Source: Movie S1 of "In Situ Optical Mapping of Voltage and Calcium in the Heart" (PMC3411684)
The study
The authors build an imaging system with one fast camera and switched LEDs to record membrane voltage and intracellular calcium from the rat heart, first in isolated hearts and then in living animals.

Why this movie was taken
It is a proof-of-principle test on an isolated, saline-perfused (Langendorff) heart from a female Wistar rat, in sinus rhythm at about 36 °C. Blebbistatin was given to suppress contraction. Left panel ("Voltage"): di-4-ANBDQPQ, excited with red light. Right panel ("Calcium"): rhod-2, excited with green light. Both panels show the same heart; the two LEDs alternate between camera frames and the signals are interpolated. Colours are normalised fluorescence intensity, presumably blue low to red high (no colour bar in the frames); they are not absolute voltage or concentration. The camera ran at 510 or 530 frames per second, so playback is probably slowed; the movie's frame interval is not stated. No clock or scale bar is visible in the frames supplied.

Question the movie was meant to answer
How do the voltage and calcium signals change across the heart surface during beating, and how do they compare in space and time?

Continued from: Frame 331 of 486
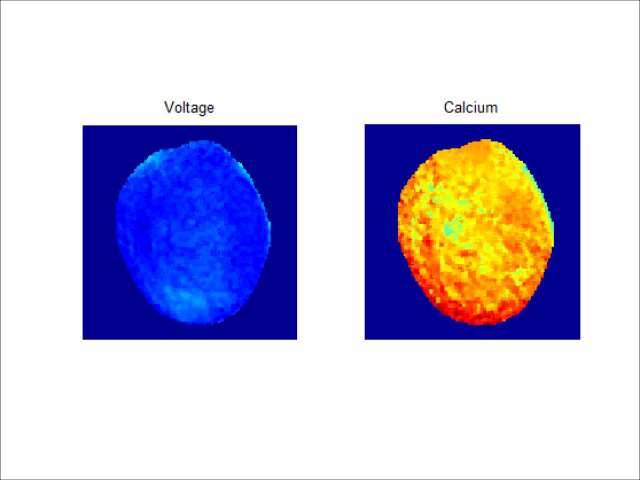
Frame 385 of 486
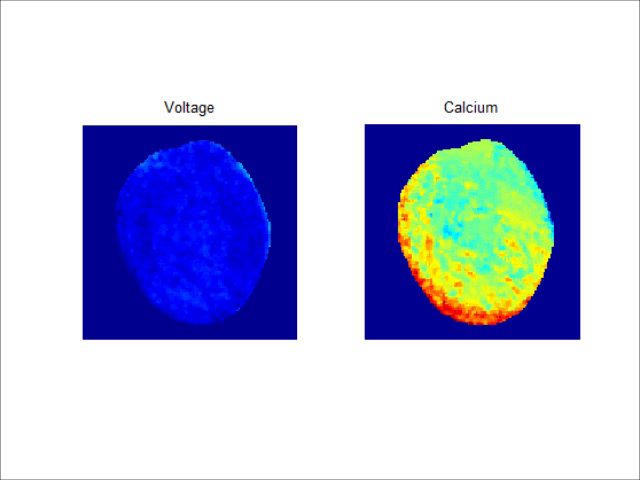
The ventricular myocytes have essentially returned to resting voltage while still clearing about half of their calcium transient. Di-4-ANBDQPQ settles into a low, nearly even map, and the last residue at the lower end almost fades into it, so that region did repolarise, only later. Inward-rectifier potassium current probably now holds the membrane near rest.

Rhod-2 keeps falling steadily, to about mid-range across the centre and upper end. This is calcium removal without electrical drive: SERCA is probably refilling the sarcoplasmic reticulum for the next beat, while sodium-calcium exchange exports the rest.

The upper end, among the last to release calcium, is now nearly level with the centre, so activation order shows only weakly in clearance. The match is partly apparent: the upper end started from a lower diastolic level, and relative to that level it still has slightly more calcium left to clear. The lower half declines more slowly, and the rim from the opposite flank around the lower end stays at about 80-85%. Slower local removal could explain this, but with the leading upper margin falling early, a rim-following contrast at uniform voltage favours residual wall motion at the edges.

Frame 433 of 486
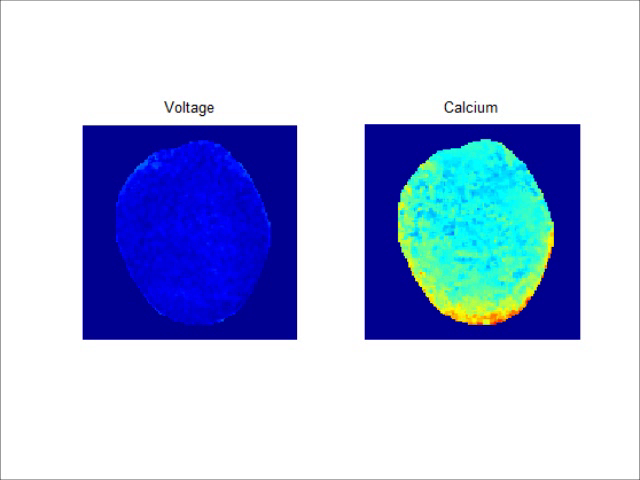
The ventricular myocytes stay at rest while they keep clearing calcium, now well past the halfway point. Di-4-ANBDQPQ is flat apart from a slight further settling, whereas rhod-2 falls from about mid-range to roughly a third or two-fifths across the centre and upper end, more slowly toward the end. A slowing decline is expected as cytosolic calcium drops and gives SERCA and sodium-calcium exchange less to transport. Refilling the sarcoplasmic reticulum during this rest prepares the next release.

The lower half and the opposite flank now fall too, so they are not locked at high calcium. The lower end still lags, and slower removal there remains possible.

Along the middle of the leading flank, however, a thin rim of rhod-2 rises while adjoining muscle falls and voltage stays flat. The same margin was bright in diastole and then fell ahead of the muscle during clearance, so this reversal probably reflects the wall relaxing back toward its resting position rather than new calcium release.

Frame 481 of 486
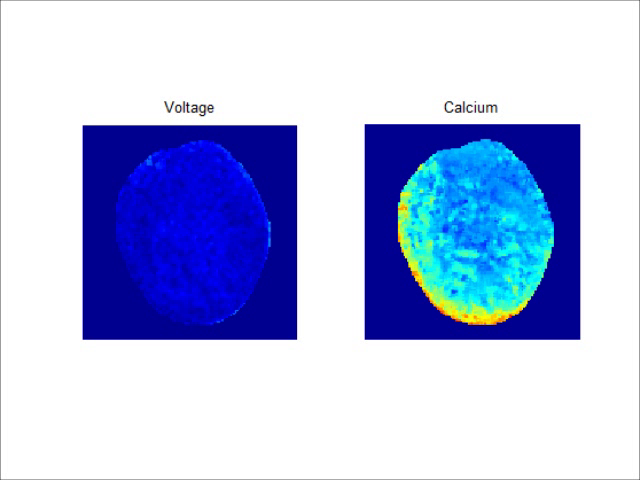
The ventricular myocytes stay in electrical rest and go on clearing calcium, with no sign yet of the next beat. Di-4-ANBDQPQ remains flat across the muscle, while rhod-2 falls gradually from roughly 35-40% to just under 30% of its range in the centre and upper end. SERCA and sodium-calcium exchange are probably still lowering cytosolic calcium, so the transient greatly outlasts the action potential, although slow dye response may add to its tail.

The lower half clears too, but patches near the centre stay higher as their surroundings fall. They do not repeat the patches seen in the opening diastole: places that were brighter then tend to be dimmer now. This gives no support to reading the early patches as muscle that always clears late, and suits shifting dye texture or scaling error better.

The rhod-2 rim on the leading flank now fades while the opposite rim brightens, without matching depolarisation. I attributed the former's rise to the wall returning to rest, but its reversal makes that too simple; opposite changes at the two edges better suit a slight sideways shift of the heart.

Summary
The ventricular myocytes carry one beat through excitation-contraction coupling: depolarisation opens L-type channels, calcium entry triggers sarcoplasmic reticulum release, and SERCA and sodium-calcium exchange then clear it. These molecular steps are known from other work (SERCA does about 90% of removal in rat myocytes, PMC4509554); the movie shows voltage and calcium signals only. Times are frame numbers, because the true interval is unknown; each map is held for six frames, giving 81 maps.

The muscle rests until about frame 115, when di-4-ANBDQPQ starts to rise. Voltage reaches mid-range at about 139 and its maximum at 169-181, almost everywhere together, with the upper end and an upper-flank patch slightly late. Rhod-2 climbs steeply by 157 and crests around 205-217, when voltage has already lost about 30%. Voltage crosses half its range near 235-247 and is essentially at rest by 385, when calcium in the centre is still near half. By 481 central rhod-2 is just under 30%, above its level in frame 1. Rhod-2 changes at the rim, and some of the fine patchiness, are probably affected by residual motion.

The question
Largely answered in time, partly in space. Calcium follows voltage by about 25 frames at half-rise (four maps) and outlasts it: voltage stays above half-range for about 100 frames, calcium for roughly 230 in the centre. If each map is one camera frame, these are about 8, 32 and 74 ms; the delay would then be of the same order as the 6 ms reported in other rat hearts (PMC13608525). Late-firing regions also raise calcium late (157, 193), but clearance follows the order of release only weakly (385). Activation spreads over only about eight frames, little more than one map, from several early areas. This suits multiple Purkinje-fed breakthroughs, although a fast front would be unresolved; in Movie S2 of the same study, with maps also held six frames, activation visibly spreads over about nine maps. Normalisation, edge motion, dye kinetics and a single beat prevent comparison of amplitudes, exact delays or beat-to-beat repeatability.

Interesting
1. Calcium trails voltage most at the upper end (about 33 frames, against 21 in the centre) and in a lower-flank patch (about 30), more than their voltage delay explains (157, 169). Local coupling may be slower, or dye loading, fat or a vessel may distort the signal. Moderate confidence in the lag, low for its cause. Repeat over many beats, swap dyes, and image sarcoplasmic reticulum release there at cellular resolution.

2. The lower end repolarises last (259), whereas the similarly late upper-flank patch catches up: voltage at half-height lasts about 112 frames there, against 95 in the centre. Its calcium also lasts longest (385). The apparent apex may have a longer action potential, perhaps from less transient outward potassium current, though motion at the lower rim could prolong both. Moderate confidence that the delay is real, low for its cause. Test with microelectrodes, ratiometric voltage imaging and 4-aminopyridine.

3. Sites that release calcium late do not reliably clear it late (385), and clearance tracks local repolarisation somewhat better than release, though much of that link comes from the lower end. Uneven SERCA or exchanger removal is possible; baseline drift and motion are alternatives. The upper end's transient is not shorter than the centre's once its lower diastolic level is allowed for. Low confidence. Fit decay rates with motion correction, measure SERCA and phospholamban by region, and apply low-dose thapsigargin.

